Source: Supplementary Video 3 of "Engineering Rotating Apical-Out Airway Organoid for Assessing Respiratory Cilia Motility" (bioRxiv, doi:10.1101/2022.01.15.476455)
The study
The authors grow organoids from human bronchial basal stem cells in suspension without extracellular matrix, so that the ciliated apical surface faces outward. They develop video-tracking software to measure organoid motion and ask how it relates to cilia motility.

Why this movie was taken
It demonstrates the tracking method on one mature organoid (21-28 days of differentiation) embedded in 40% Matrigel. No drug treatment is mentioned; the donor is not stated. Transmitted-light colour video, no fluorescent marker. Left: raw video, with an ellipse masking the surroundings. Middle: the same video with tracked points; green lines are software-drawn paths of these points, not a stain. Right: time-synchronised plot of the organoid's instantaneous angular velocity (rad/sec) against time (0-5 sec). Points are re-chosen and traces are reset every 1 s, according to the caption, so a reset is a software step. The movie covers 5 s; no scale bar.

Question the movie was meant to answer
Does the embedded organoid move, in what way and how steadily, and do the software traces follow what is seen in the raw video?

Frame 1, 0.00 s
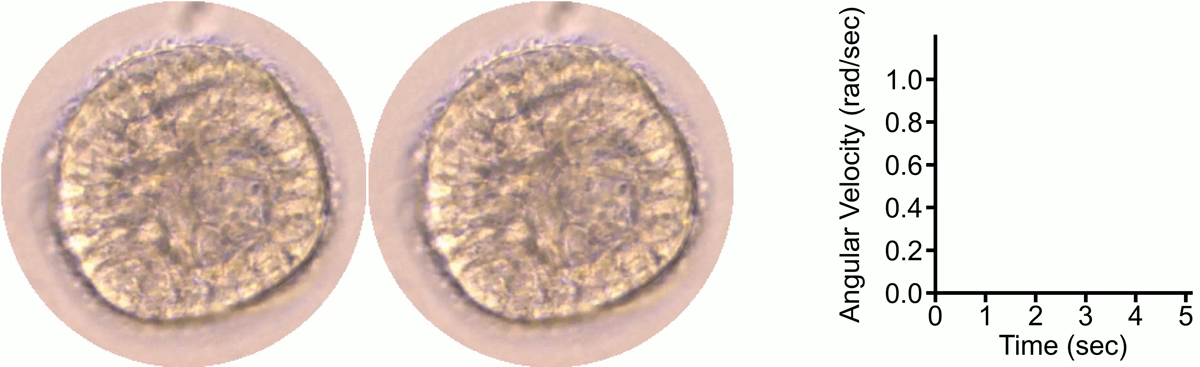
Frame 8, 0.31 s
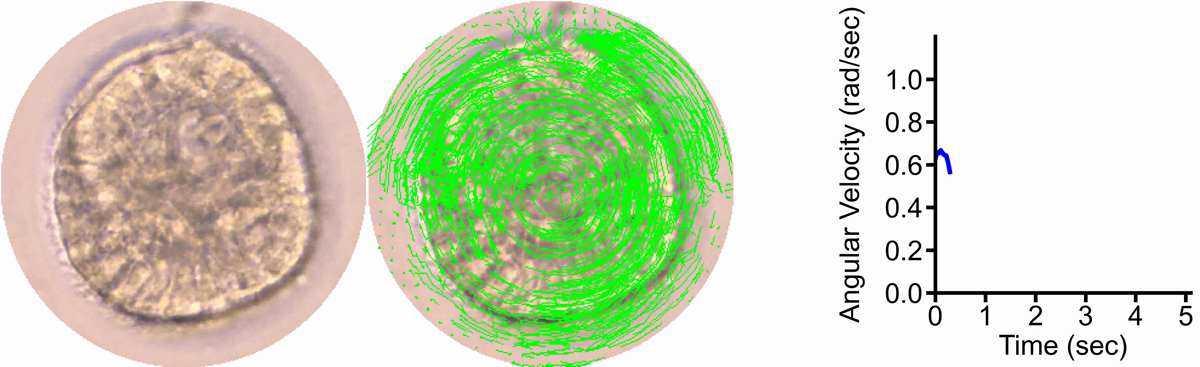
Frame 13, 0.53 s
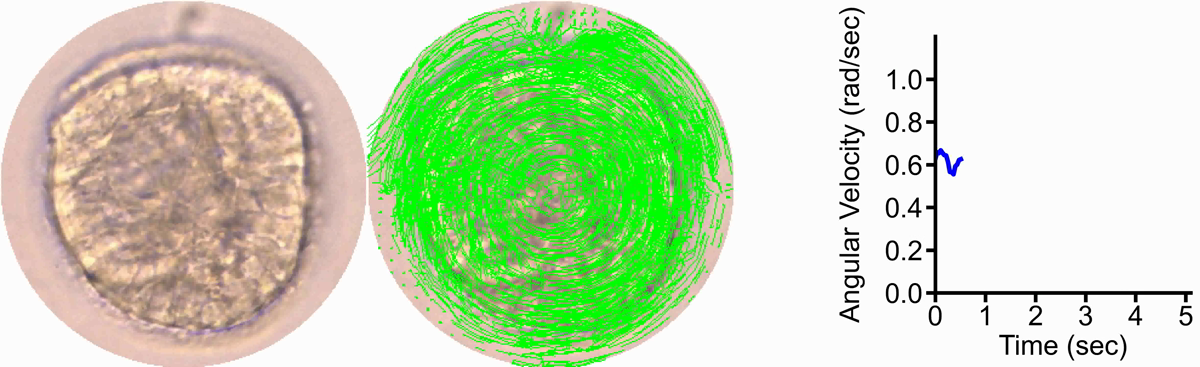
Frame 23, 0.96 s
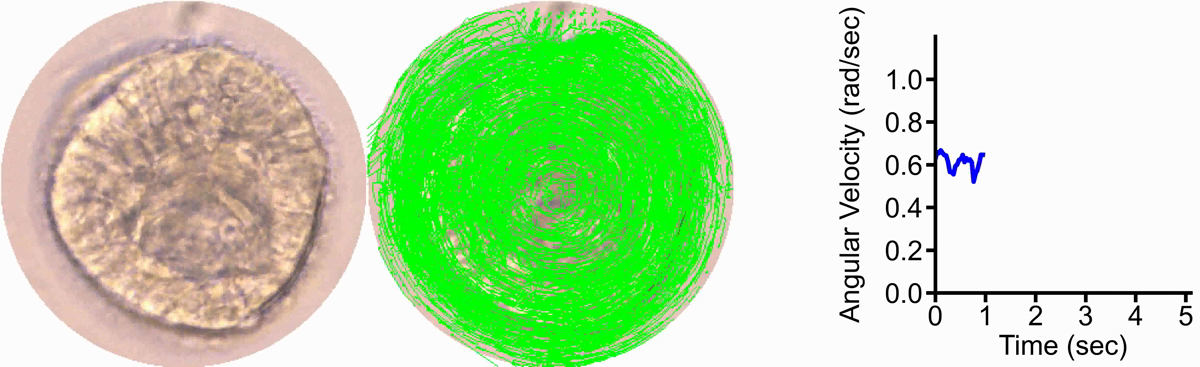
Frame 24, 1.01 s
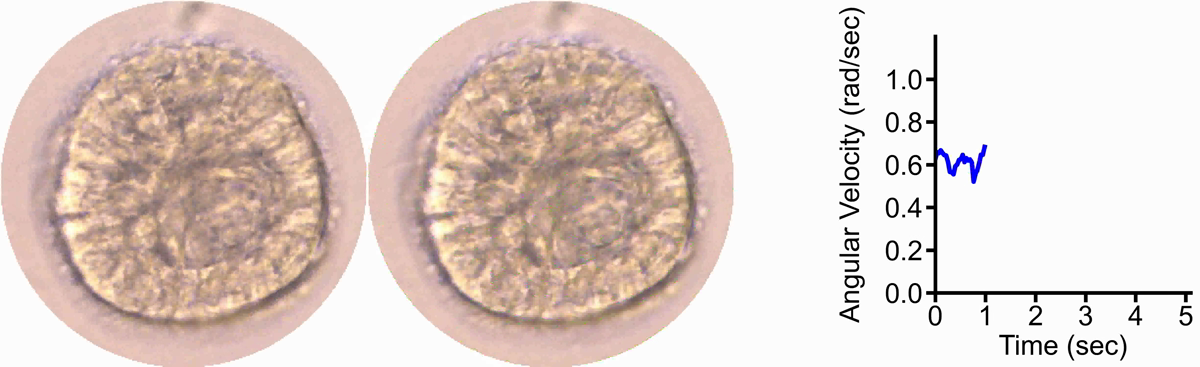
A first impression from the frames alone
The tissue turns about tenfold faster than the velocity plotted for it. Seen: landmarks (rim corner, rounded interior structure, dark-centred inclusion) recur about every 1.05 s, some 4.7 turns in 5 s or about 6 rad/s, while the plot stays at 0.48-0.69 rad/s. Its clock keeps pace with the movie. Inference: displayed steps are near-multiples of 7°, which implies roughly 50 recorded frames per movie second. If those frames were really about 0.2 s apart, the plotted value would be right and the video sped up; if the video is real time, the plot is about tenfold low. Stationary gel points averaged in could lower the value, but probably not tenfold. The true speed sets the ciliary torque and drag inferred, so relative comparisons may survive while absolute values may not.

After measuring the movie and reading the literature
Plotted organoid speed disagrees with its own video
The organoid turns ten times faster on screen than its plotted speed, in 5 of 5 rotating panels the mismatch is 7- to 10-fold, and the likeliest cause (not proven) is a recording of 30 seconds or more squeezed into 5, plus tracking software that misses part of the motion.

Airway organoids with outward-facing cilia row themselves round inside Matrigel, and the authors use turning speed as a readout of ciliary function. The first reader noticed that the tissue turns about ten times faster than the speed plotted beside it. That is correct: pose tracking gives 4.66 turns in 5 s, or 5.86 rad/s, while the plot averages 0.574 rad/s. A synthetic rotation was recovered exactly.

The mismatch appears in 5 of 5 rotating panels, 7.0- to 10.2-fold. The two stationary panels, PCD and 1 mM EHNA, show no rotation and a zero plot.

The cause is inferred, because neither timestamps nor the authors' code were available. I wrote a Lucas-Kanade tracker like the one described. On a synthetic disc it is exact up to 7° per step and loses motion at 14° and 21°. On the five rotating panels it recovers 60-95% of the true step. Its output divided by the plotted values gives nearly one time per step, 0.236 s with 9% spread, against 24% for true steps. Over 125 steps that is 29.5 s, and Methods give 30-s recordings. The favoured account is that each '5 s' axis holds a whole recording, about sixfold compressed, and that the tracker under-reads the rest. Video 3 would then turn at about 0.98 rad/s.

Several measurements weaken this. Including the jumps at trace resets lengthens the estimate to 31-37 s. At 4 of 5 trace starts, inner traces span about one recorded step while the image moved three, which dropped display frames explain as well as tracker loss. A rival in which software followed every recorded frame is almost as consistent but needs 35-51 s. My tracker also reads 0.2-0.5° per step on stationary organoids, and the early 10% fall in Video 3's plot is not matched by the tissue.

This is therefore a technical artefact, not new biology. Within Video 3 the tissue turns as a rigid body. Absolute values in the plots should not be used without the acquisition rate.

Whether comparisons survive is partly open. The order of speeds is the same in pose and plot across all five panels, and complete stops are safe. But in the one organoid filmed rotating before and after, the control slows 41% in the images and 15% in the plot; my tracker, given the same images, reports 20%. Graded effects could be understated, if recording rates were equal. Rotating spheroids were known (PMC5364668); I found no printed check of this mismatch, but the iScience version could not be opened. Frame times from the EVOS files would settle it.

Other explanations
1) Tracker ran on every recorded frame and read it nearly right, so the movie is sped up more. Recorded step / plot gives 0.208 (V3), 0.270, 0.187, 0.205 s for the four panels with a fitted step (the last fits poorly). That is almost as constant, but implies about 35-51 s of recording, against 30 s in Methods. Not excluded; 0.2.
2) Real-time movie with a wrong software time base: numerically equivalent to compression and not separable without timestamps; 0.15.
3) Exactly tenfold speed-up with a correct plot: 2 of 5 panels are near 10, 3 of 5 are 7-8; unlikely as the whole account; 0.05.
4) Stationary gel points alone: lower my tracker to about 0.87 of true at 7° steps; contributes, far from 0.1.
5) Misread period or symmetry: rejected by pose sum, recurrence and synthetic control.
6) Core and rim turning at different speeds: in the 4 of 4 single-quantum (about 7°) steps tested, 97-99% of inside points lie within 25% of the rigid step; rejected in Video 3.

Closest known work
Nearest opened: PMC5364668 (passages), healthy nasal spheroids that spin around their own axis, filmed at 83 frames per second; same phenomenon, but they say they had no solution for assessing moving spheroids, so no speed to compare. PMC9089294 (passages): apical-out airway organoids, no cilia-driven rotation speed in the passages. PMC13507971 (passages): cites the source's protocol, no rotation measurement found. The published version, iScience 2022 PMC9356180, is not in the open collection, so a correction or frame rate there is unchecked. Loss of Lucas-Kanade tracking at large displacements is established knowledge. Left as new: only the measured mismatch in these movies, a technical point.

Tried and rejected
Cilia in Video 1 as a clock: broad low-frequency peak, unusable at unknown fps. Video 2: every fourth frame is a duplicate, 182 unique frames, one turn per 29 unique frames; playback rate unknown, and its pose steps were unreliable. OpenCV was absent, so a tracker was written and tested on synthetic discs. On stationary panels that tracker has a noise floor of 0.47° (PCD) and 0.20° (1 mM EHNA) per step where true motion is about 0 and the plot is 0: it differs from the authors' software at low speed. Unique-frame counts in Video 4 (about 170-186) are weak because integer fits are poor (residual 0.14-0.20 against 0.25 by chance).

